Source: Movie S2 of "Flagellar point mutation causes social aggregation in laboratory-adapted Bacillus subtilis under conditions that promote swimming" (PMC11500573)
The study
The authors compare the ancestral Bacillus subtilis strain 3610, a rod-shaped bacterium with flagella distributed over the cell surface, with an isolate obtained after about 300 generations of laboratory batch culture in LB broth. They examine the flagella and the behaviour of cells in liquid.

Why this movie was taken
It shows the ancestral (wild-type) strain 3610, as the reference for companion movies of the lab-adapted isolate and of a cheA (chemotaxis gene) deletion in the 3610 background. Log-phase cells grown in LB were imaged at 250 ms per frame, 40 frames, so about 10 s in all. Single greyscale panel, with no fluorescent marker mentioned; it appears to be transmitted light, but the exact mode for this movie is not stated. In the general method, a drop of culture is held between a slide and a raised coverslip, so there is depth of liquid above and below the focal plane. No scale bar or clock is printed, and the pixel size is not given.

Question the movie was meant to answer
How do individual cells of the ancestral strain behave in broth, do they change position or orientation, and how do they behave when near one another?

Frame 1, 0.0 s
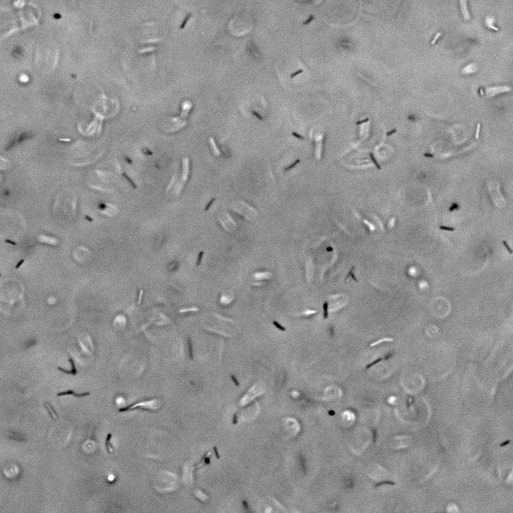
These are growing *Bacillus subtilis* 3610 cells suspended in broth, rods that normally swim with flagella distributed over the cell body. In other work, rotary motors powered by ion flow turn these helical filaments. Counterclockwise rotation gathers them into a bundle that drives a run, and when motors switch direction the bundle loosens and the cell tumbles to a new heading. The kinase CheA sets this balance by phosphorylating CheY, which in *B. subtilis* favours runs, the reverse of *E. coli*. The movie will test how often ancestral cells travel and turn, and whether neighbours pass, collide or stay together.

At this moment the population is dispersed, mostly as single rods and short pairs with no large clumps. Cells point in every direction: some lie flat as dark rods, while compact dots are probably rods seen end-on. Pale and ringed outlines are cells above or below focus, so the suspension occupies depth and cells may later leave view by swimming vertically. Several bent or V-shaped doublets are probably daughters still joined after division, as expected in log phase, though chance contact or overlap could look the same. Flagella are not resolved, and one frame cannot show who is swimming.

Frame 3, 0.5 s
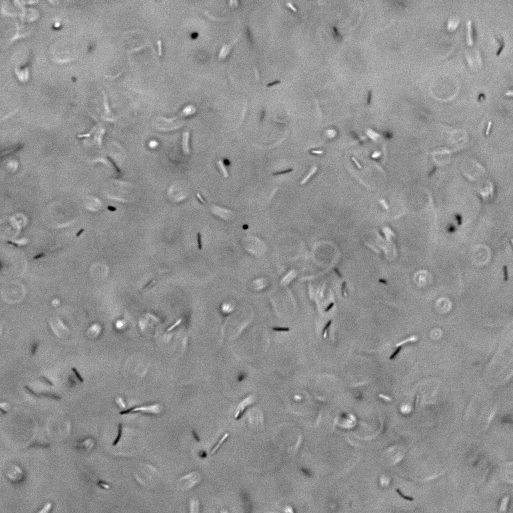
Individual cells are moving and turning independently, as expected of flagellar swimming. On the left side of the field, one rod shifts more than a body length in half a second, another about one body length in a different direction, and a short rod slews through a large angle as it advances. Neighbours heading different ways mean that bulk flow is not the main cause, although the whole suspension also drifts slowly one way, by about a tenth of a body length per 0.25 s. The larger steps are probably too big for Brownian motion alone. Another cell seen end-on tips over with little displacement, which could be a tumble, bundle loosening, or rotational diffusion. Faster cells may cross the view untracked at this frame rate.

Not every cell travels: a long body in the lower left, at least twice the length of a single rod, nearly keeps its place and angle, perhaps held at glass or non-motile. The S-shaped pair moves while its halves stay together, supporting joined daughters. On the lower right, two neighbours draw close, but the movie cannot yet distinguish contact from overlap in depth.

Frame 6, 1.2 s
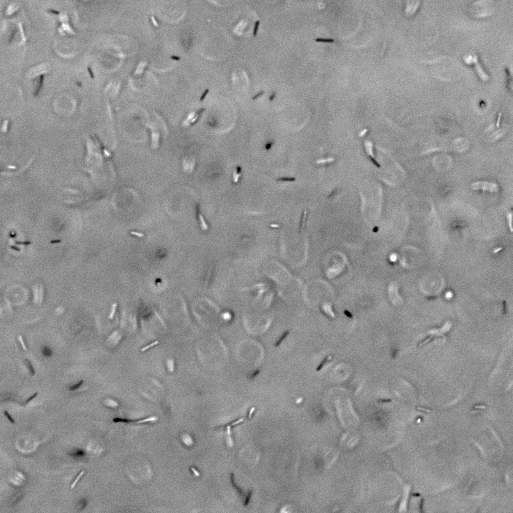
Single cells and pairs keep changing both position and heading, and some now show these as separable behaviours. Near the lower left, one rod goes from lying flat to end-on and then lies across its old angle, hardly travelling over 0.75 s. This resembles a tumble, with motors reversing and the bundle loosening, though rotational diffusion could contribute. Close by, another rod advances about two body lengths, roughly along its axis despite some wobble, as bundle-driven swimming predicts.

The long lower-left body slips sideways and tilts slightly while keeping one end deeper than the other, so firm attachment to glass now looks less likely. It moves the way the suspension drifts, though somewhat faster, so much of this shift is probably passive. At about three rod lengths, it is probably a short chain. A dark cell beside it fades, probably leaving focus. The bent doublet on the lower right moves about two body lengths without separating, again suggesting linked daughters. Below the centre, a rod nears a pair and then stays close in a T-shape; this could be contact or overlap in depth, and is too brief to show adhesion.

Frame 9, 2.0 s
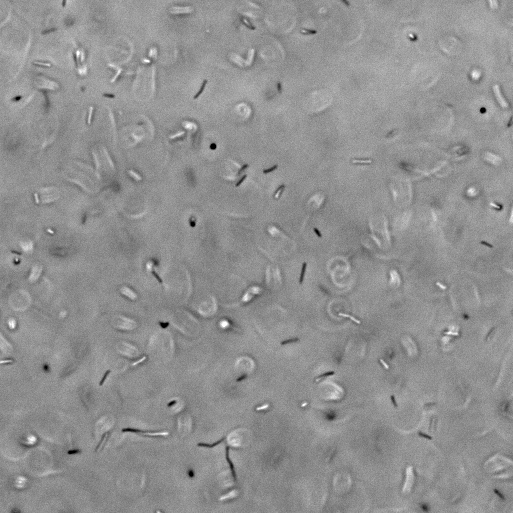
Cells that come close keep moving independently, so proximity here does not amount to lasting attachment. Right of the upper centre, two rods lying nearly end to end drift apart to about two body lengths: one turns crosswise almost in place, while the other moves sideways and then leaves focus. The T-shape below the centre also opens up: the pair shifts away while its partner tips end-on and defocuses, which favours overlap in depth or brief contact over adhesion. A bent doublet below moves up toward that pair with its halves together, as expected of undivided daughters.

Changing direction still does not require travel. Left of centre, a short rod goes from end-on to flat, then swings to a crossing angle with little displacement, suggesting repeated bundle loosening, though rotational diffusion could contribute. The long lower-left body moves only a fraction of its length in 0.75 s, sideways to its axis and in the direction of the suspension's drift, so it shows no sign of propelling itself.

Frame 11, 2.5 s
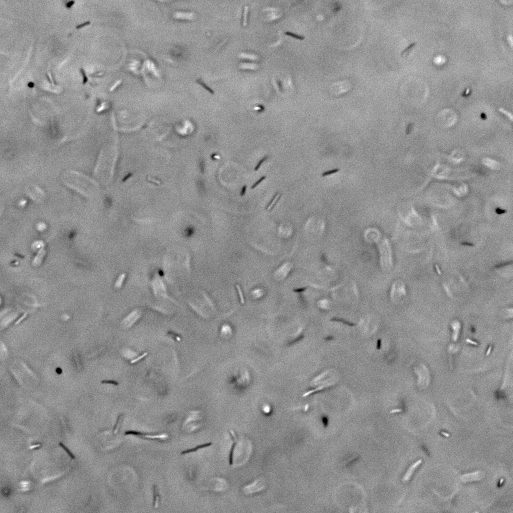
Pairs now split into two kinds: those that separate freely and those that behave as one hinged body. Near the bottom, two doublets whose ends almost touched part within 0.5 s, one backing off sideways by about a single cell length and the other sliding upward, so neither was lastingly attached. As it leaves, the first doublet straightens from a V to nearly a line without splitting, which suggests flexible joining at the division site. Just below the centre, another close pair opens a gap and its members point differently; they may have been unlinked neighbours or daughters finishing separation.

Travel and turning remain distinct. Right of centre, a rod advances about one and a half body lengths, mostly along its axis, while shifting in depth. Near the top, another swings roughly 80° almost in place, probably a tumble, though its flagellar state is unseen. The long lower-left body barely moves.

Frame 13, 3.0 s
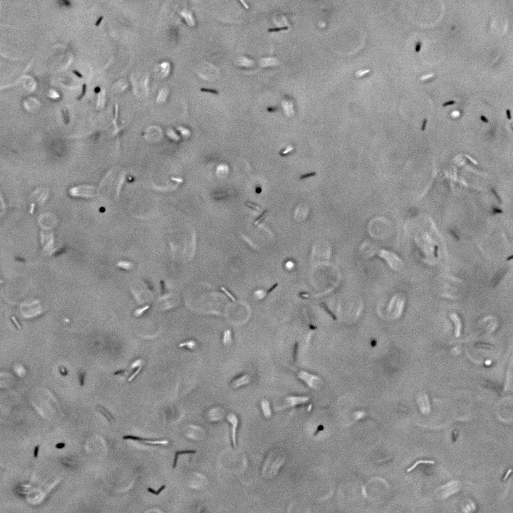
Joined daughters now fold as well as travel, which strengthens the hinge interpretation. Near the bottom, the doublet that had straightened drifts sideways, then folds to roughly a right angle in the final 0.25 s; to its right, another doublet bends as it turns. Both pairs stay whole. Each half probably carries its own flagella, so unequal thrust could flex the division site, though drag and thermal motion may contribute, and tilt in depth can exaggerate the angle.

The loose group just above the centre reshuffles instead. One rod leaves at a steady pace, covering nearly two body lengths roughly along its axis, as in a run; another tips end-on almost in place, and two now lie close or overlap. Right of them, a rod moves over a body length while its axis swings back and forth, perhaps wobble from an off-axis bundle. A short rod left of centre again reorients steeply, then stands end-on, barely travelling. The long lower-left body scarcely moves.

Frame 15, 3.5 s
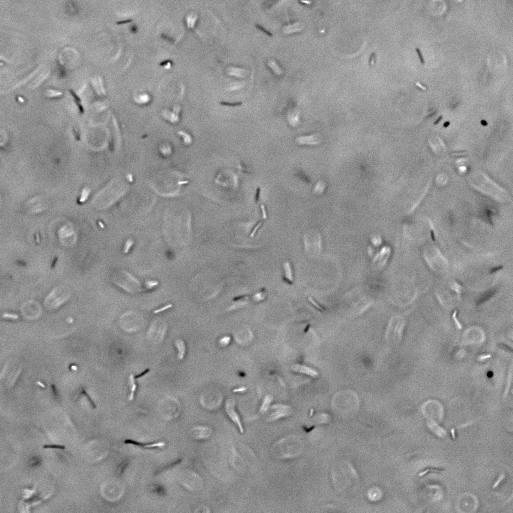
Cells that meet can pass one another without sticking. In the lower-left group, a dark rod approaches a bright one from the left, crosses it in an X, and emerges on the other side about 1.5 body lengths from its start. Their opposite contrast suggests different depths, so it probably swam over or under its neighbour. In the upper centre, another rod covers a similar distance, roughly along its axis, consistent with a run.

Folding of joined daughters is reversible: the right-angled doublet near the bottom appears to reopen to nearly straight within 0.25 s, then fades from focus. This fits a flexible division site bent by changing thrust or drag. The bent doublet on the lower right, by contrast, shifts and changes depth while keeping a bend of roughly 40°, and stays whole.

Just above the centre, an end-on cell tips flat and lines up with two nearby rods whose angle opens; the movie cannot yet separate a short chain from chance alignment. The long lower-left body still barely moves.

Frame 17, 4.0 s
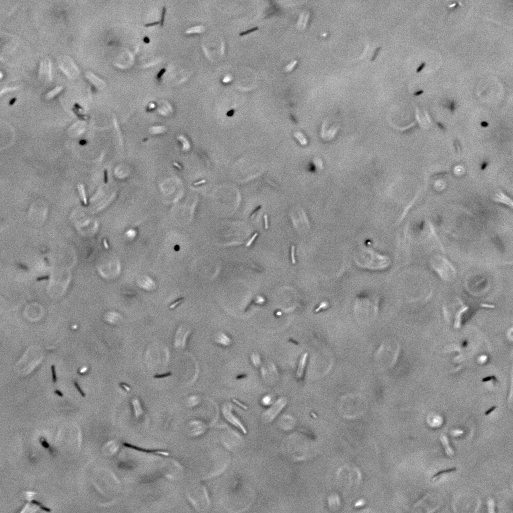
Runs, partings and hinge movements continue side by side. In the lower-left group, the dark rod that had crossed its neighbour keeps going, covering a little over a body length away from it in two similar steps, as a sustained run would. The bright pair it left behind, which looked linked end to end, slips into parallel offset rods and then parts by about 1.5 body lengths; these were probably unlinked neighbours, or daughters completing separation.

Other pairs hold. On the lower right, the bent doublet opens to nearly straight while shifting about a body length. A doublet left of centre bends into a shallow V, then straightens, almost without travelling, so flexing need not accompany propulsion; tilt in depth may contribute.

The trio above the centre shifts downward, but its rods turn differently and lose their end-to-end line, favouring loose neighbours over a chain. The long lower-left body stays nearly in place, although its bend smooths out.

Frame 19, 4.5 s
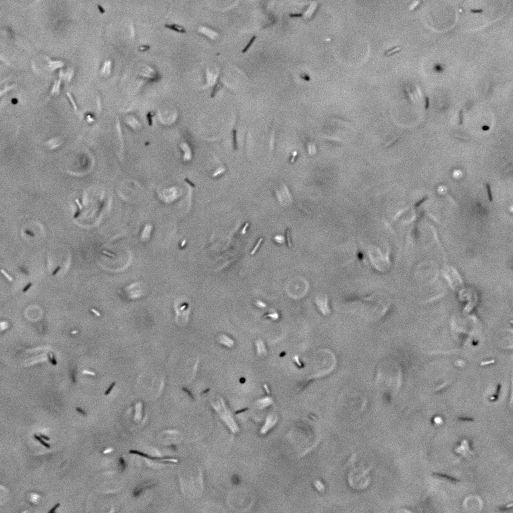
Swimming cells here run along gently curved paths, not only straight ones. Below the left centre, a rod advances about two body lengths in two similar steps while its axis turns to follow its path. On the lower right, another covers more than 1.5 body lengths as its axis levels out. A bundle probably stays engaged in both, with rotational diffusion or drag near glass bending the run. On the far right, a nearly end-on cell lies flat as it travels about 1.5 body lengths, apparently swinging from a steep course into the focal plane.

Two members of the loose group right of centre converge from over two body lengths to less than one; contact is unproven. The bent doublet on the lower right rotates steeply without splitting, while a straighter one below it turns roughly 35° almost in place. Near the lower-left edge, a compact pair unfolds into two side-by-side rods, either hinged daughters or neighbours. The long lower-left body still only creeps.

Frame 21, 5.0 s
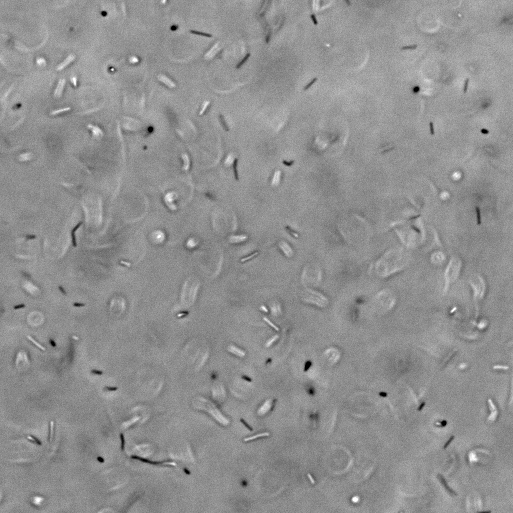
Neighbouring cells again part, and this settles one open case: the compact pair near the lower-left edge, left undecided between hinged daughters and neighbours, separates by about a body length. One member swings upright while the other tips steeply, so no lasting link held them; they may have been unlinked cells or daughters finishing separation.

True doublets still flex as one unit. Left of centre, a doublet moves more than a body length, looks nearly straight midway, then bends into an open V without splitting.

Between these, two nearby rods reorient with little travel. One goes from flat to end-on to flat within 0.5 s, switching contrast; the other swings steeply in 0.25 s and then holds its new angle. That abrupt swing and pause fit a tumble, though rotational diffusion remains possible. Meanwhile a rod passes the end of the long lower-left body in two similar steps along its axis, as in a run, while the long body only creeps.

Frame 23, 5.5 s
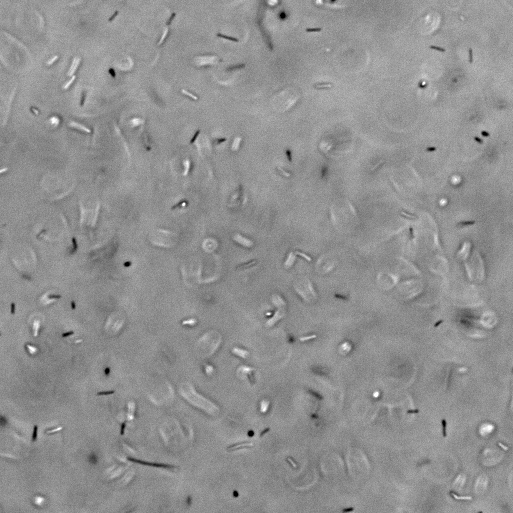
Cells again leave neighbours freely, and one departure looks like a run. Below the centre, a rod in a close trio swings nearly level, then moves away in two steps of about one body length, increasingly along its axis, as an engaged bundle would drive it. Its two companions reorient but stay behind. Lower down, a dark and a bright rod briefly almost touch, then separate as one probably tips end-on and the other slides off.

Turning need not be abrupt: on the right, a rod sweeps through nearly 90° in two successive steps, travelling less than its length. This could be a prolonged tumble, rotational diffusion or wall drag.

At the lower right, a nearly straight doublet bends sharply while shifting roughly a body length, its halves now at different depths but still together. Two rods right of centre meet in a V, though contact is unproven. The long lower-left body straightens and levels with little travel. At the top of the field a second long, bent body, probably also a chain, slides lengthwise further into view.

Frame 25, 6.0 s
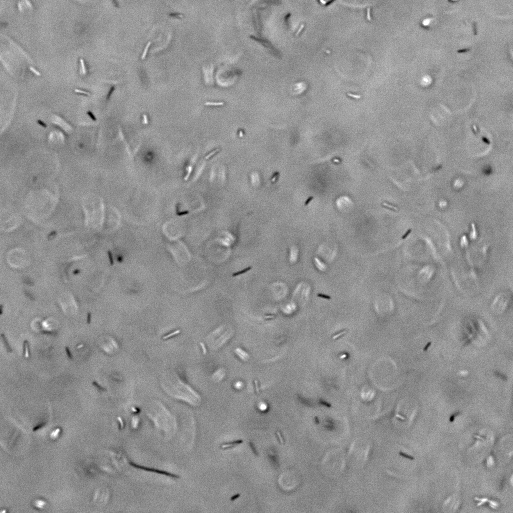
Cells that meet or line up part again, and the V right of centre noted at 5.5 s is now resolved: one rod holds its place while the other slides off and tilts, leaving their centres about 1.5 body lengths apart. In the upper left, two rods nearly end to end first swing to a right angle, then open a clear gap. They could be neighbours or daughters finishing separation, so a hinge-like bend alone does not prove a lasting link.

The V-shaped doublet left of centre, by contrast, turns and flexes while staying whole.

Below it, a compact, tilted cell levels out and advances about a body length, faster in the second step, as an engaged bundle would produce. Near the centre, another rod swings steeply, then partly back, almost in place; wobble, a tumble or rotational diffusion could do this. The lower-right doublet moves over a body length into an X-shaped overlap, contact unproven. The long lower-left body only creeps.

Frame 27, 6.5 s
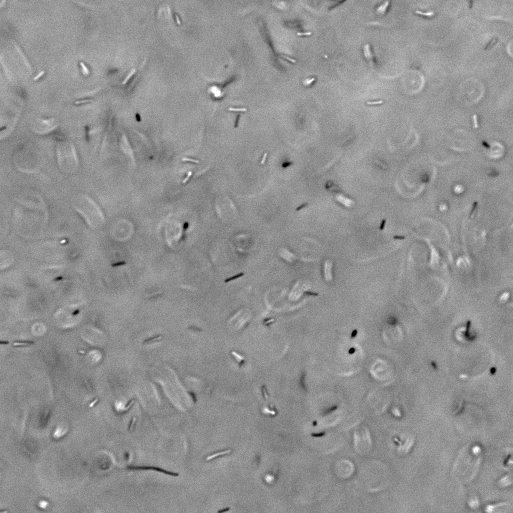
Cells here slow as they turn, a pattern expected when a run ends. Right of the upper centre, a rod covers over one body length along its axis in 0.25 s, then advances less than half a length while swinging roughly 40°. Its bundle may have loosened, though rotational diffusion or tilt could contribute.

Left of the upper centre, a rod moves over a body length toward an end-on cell that tips flat beneath it, forming a T. Their different contrast suggests different depths, so contact is unproven. Just below them, another rod advances a little over a body length the opposite way, roughly along its axis, so the slow drift of the suspension cannot explain either. Nearer the centre, a longer rod covers only about half its length.

The V-shaped doublet left of centre tips one half end-on, then swings the other out of focus, apparently still joined: hinged daughters also rotate through depth. The long lower-left body bends again with little travel, so it remains flexible. The lower-right X reaches the field edge unresolved.

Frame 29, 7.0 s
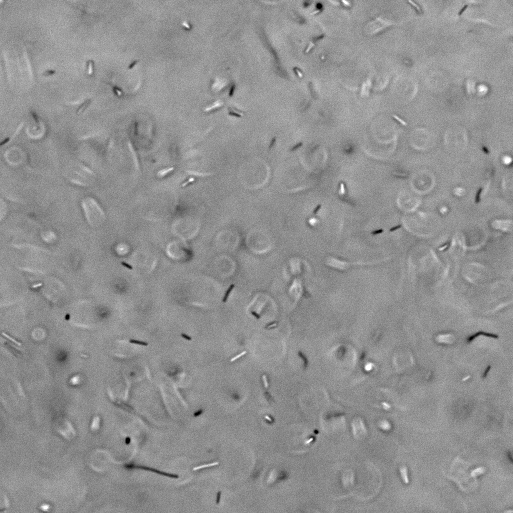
Swimming and turning in place continue side by side. Right of the upper centre, a rod that began nearly horizontal swings onto a slanting course, then covers just under a body length in each of two similar steps with its axis along its path, as an engaged bundle would drive it. In contrast, a cell near the right edge goes from end-on to flat to steep while hardly travelling. Below the centre, another rod swings through a large angle almost in place. Repeated tumbles probably drive such turns, though rotational diffusion remains possible.

On the lower right, a doublet with one half upright and the other blurred tips flat and opens into a wide V, its halves still together. This supports joined daughters rotating through depth.

Two nearby rods right of centre turn independently, then line up end to end across a gap, so alignment alone does not show linkage. The T-shaped pair probably narrows into an overlap, with contact still unproven. The long lower-left body barely moves.

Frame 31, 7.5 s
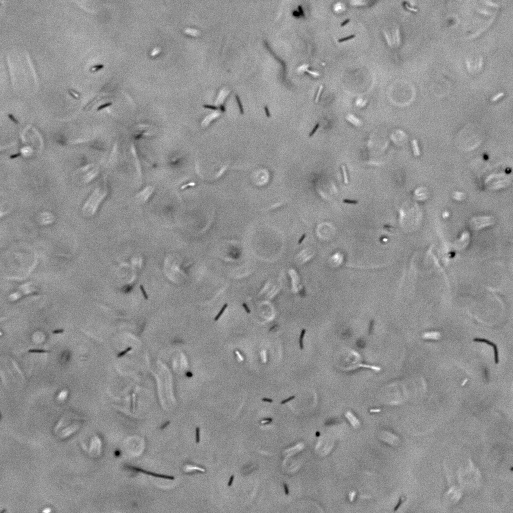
Cells switch between running and turning within the same small neighbourhood. Below the centre, the upper rod of a close pair moves about one body length in each 0.25 s step, along its axis, leaving its partner behind, as a bundle-driven run would. Beside its path, another rod turns through nearly 90° almost on the spot, most of it in the second step. This is probably a tumble, though rotational diffusion could contribute, and the cell also tilts in depth.

The wide V on the lower right folds progressively to near a right angle, barely travelling; one half swings much more than the other, as unequal flagellar thrust or drag on joined daughters could produce. A smaller bent doublet below the centre straightens while advancing about a body length.

The two rods lined up right of centre close in, then lose their alignment as one tips end-on and the other fades from focus, so they were probably unlinked. The long lower-left body barely moves.

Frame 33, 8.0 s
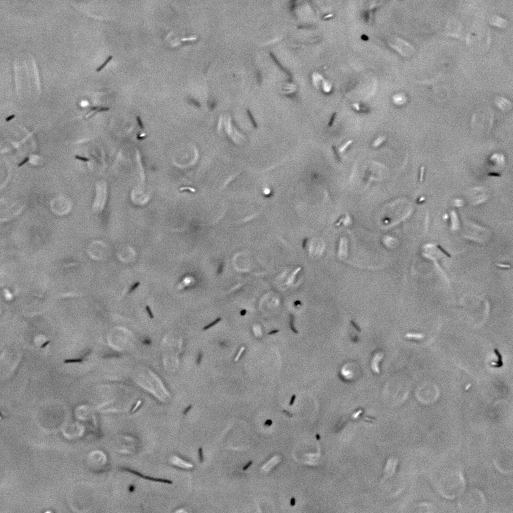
Cells again pass close to one another and carry on. Below the centre, one of two short rods advances about a body length in each step, roughly along its axis as in a run, reaches its neighbour, then moves past it and blurs, probably at another depth. The neighbour swings steadily toward upright almost in place. An end-on cell above the long lower-left body probably tips as it crosses, then stands end-on again beyond it; the long body, scarcely displaced, does not hold it.

Slightly higher, two bright rods behave differently: one swings abruptly through about 50° and then keeps its new angle, as a tumble would allow, though rotational diffusion remains possible, while the other moves away in two similar steps.

On the lower right, the right-angled doublet first turns as a unit, then folds tightly as one half tilts through depth. Its halves still stay together, as expected of flexibly joined daughters.

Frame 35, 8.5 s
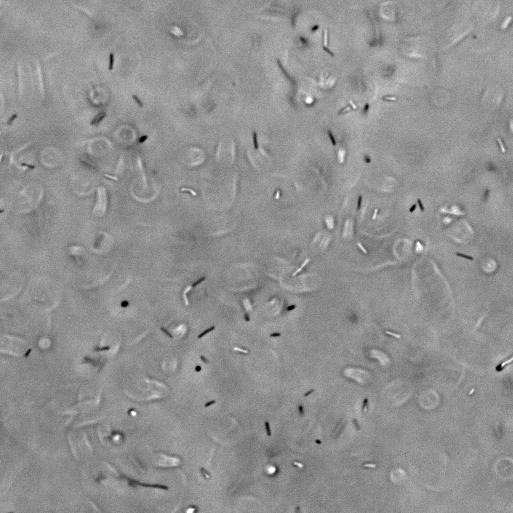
Cells keep alternating bundle-driven runs with turns in place. Right of centre, a rod advances about a body length in each 0.25 s step, along its axis and changing contrast with depth, as a run would. The nearly end-on cell ahead tips flatter, leaving the two in a narrow V; contact is unproven. In the lower left, a short rod makes two similar steps sideways as its axis swings toward its path.

Below the centre, a bright rod goes from flat to end-on, then flat at a crossing angle without travelling. Lower down, an end-on cell tips flat progressively, almost in place. Tumbles probably contribute, though rotational diffusion remains possible.

The tightly folded doublet on the lower right reopens at the field edge, one half upright and the other extended, so that fold was also reversible. Left of centre, another doublet tips into an open V as a rod nears its end, probably at another depth. The long lower-left body scarcely travels, but its left half blurs, through tilt or an overlapping cell.

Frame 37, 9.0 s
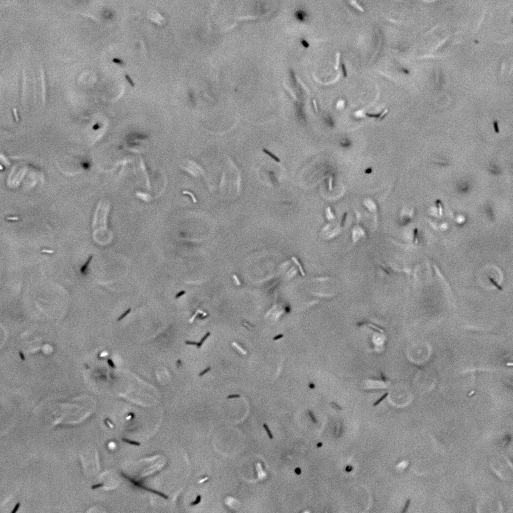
Neighbouring cells here can both leave a partner and come together. Below the centre, the dark rod touching the V-shaped doublet moves off at about a body length per 0.25 s, wobbling around its path as in a run. The doublet travels another way, opening to a shallow arc and then refolding without splitting. Just below, a rod probably closes on its neighbour, and they hold an end-to-end V for 0.25 s while the angle narrows. This could be contact or overlap, and is too brief to show adhesion.

On the right, a rod makes two steps of about a body length as its axis swings toward its course, as bundle-driven swimming predicts. Left of centre, an end-on cell tips flat, then swings to a new slant nearly in place, probably a tumble, though rotational diffusion remains possible. The narrow V right of centre becomes parallel, then is no longer a pair. The long lower-left body tilts, its left half sharp again, with little travel.

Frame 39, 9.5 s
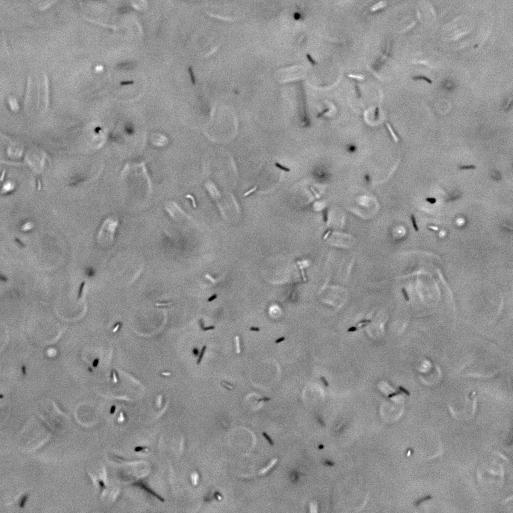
Cells are still swimming, turning and changing partners as the movie nears its end. Just below centre-left, a bright rod makes two similar steps of about a body length while its axis wobbles, like a run with an unsteady bundle. Near the right edge, another moves about a body length along its axis and then leaves view. Between them, a bright rod swings about 45° almost in place and then holds its new angle, probably a tumble, though rotational diffusion remains possible.

In the lower left, a close pair steadily opens to about 1.5 body lengths. On the lower right, two dark rods draw into a shallow V, contact unproven. The V-forming pair seen at 9.0 s folds tightly, then one member stands upright beside the other, so linkage remains unresolved.

The nearby bent doublet tips through depth and reopens, apparently still joined. The long lower-left body tilts and its left half blurs, with little travel.

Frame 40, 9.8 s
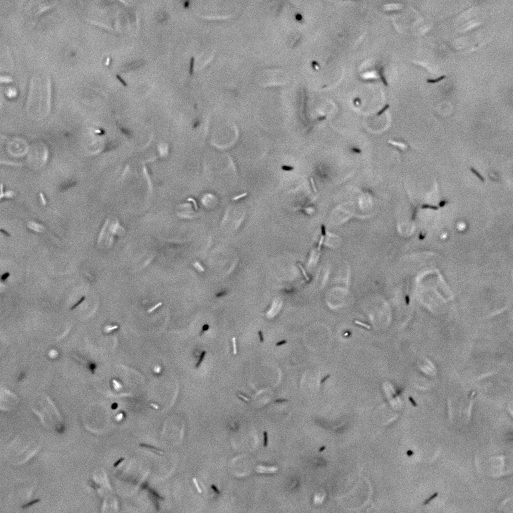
The cells end the movie still motile and still separating from neighbours. Two open cases on the lower right resolve: the shallow V breaks up as one rod slides off and the other blurs, and a dark-bright pair nearer the centre parts by about a body length, one member now end-on. Near the right edge, a level rod swings roughly 45° while shifting less than its length, probably a tumble, though rotational diffusion remains possible.

Joined daughters keep flexing. On the upper right, a bent doublet moves nearly its own length and its bend reverses without splitting. The V just below centre-left tips almost end-on, apparently whole. The long lower-left body bends and defocuses with little travel.

Over about 10 s, ancestral cells mostly acted as independent swimmers that run, turn and pass one another, with no visible build-up of clumps. Flagella stayed unresolved, so bundling and motor switching remain inferences, and chemotaxis was not tested.

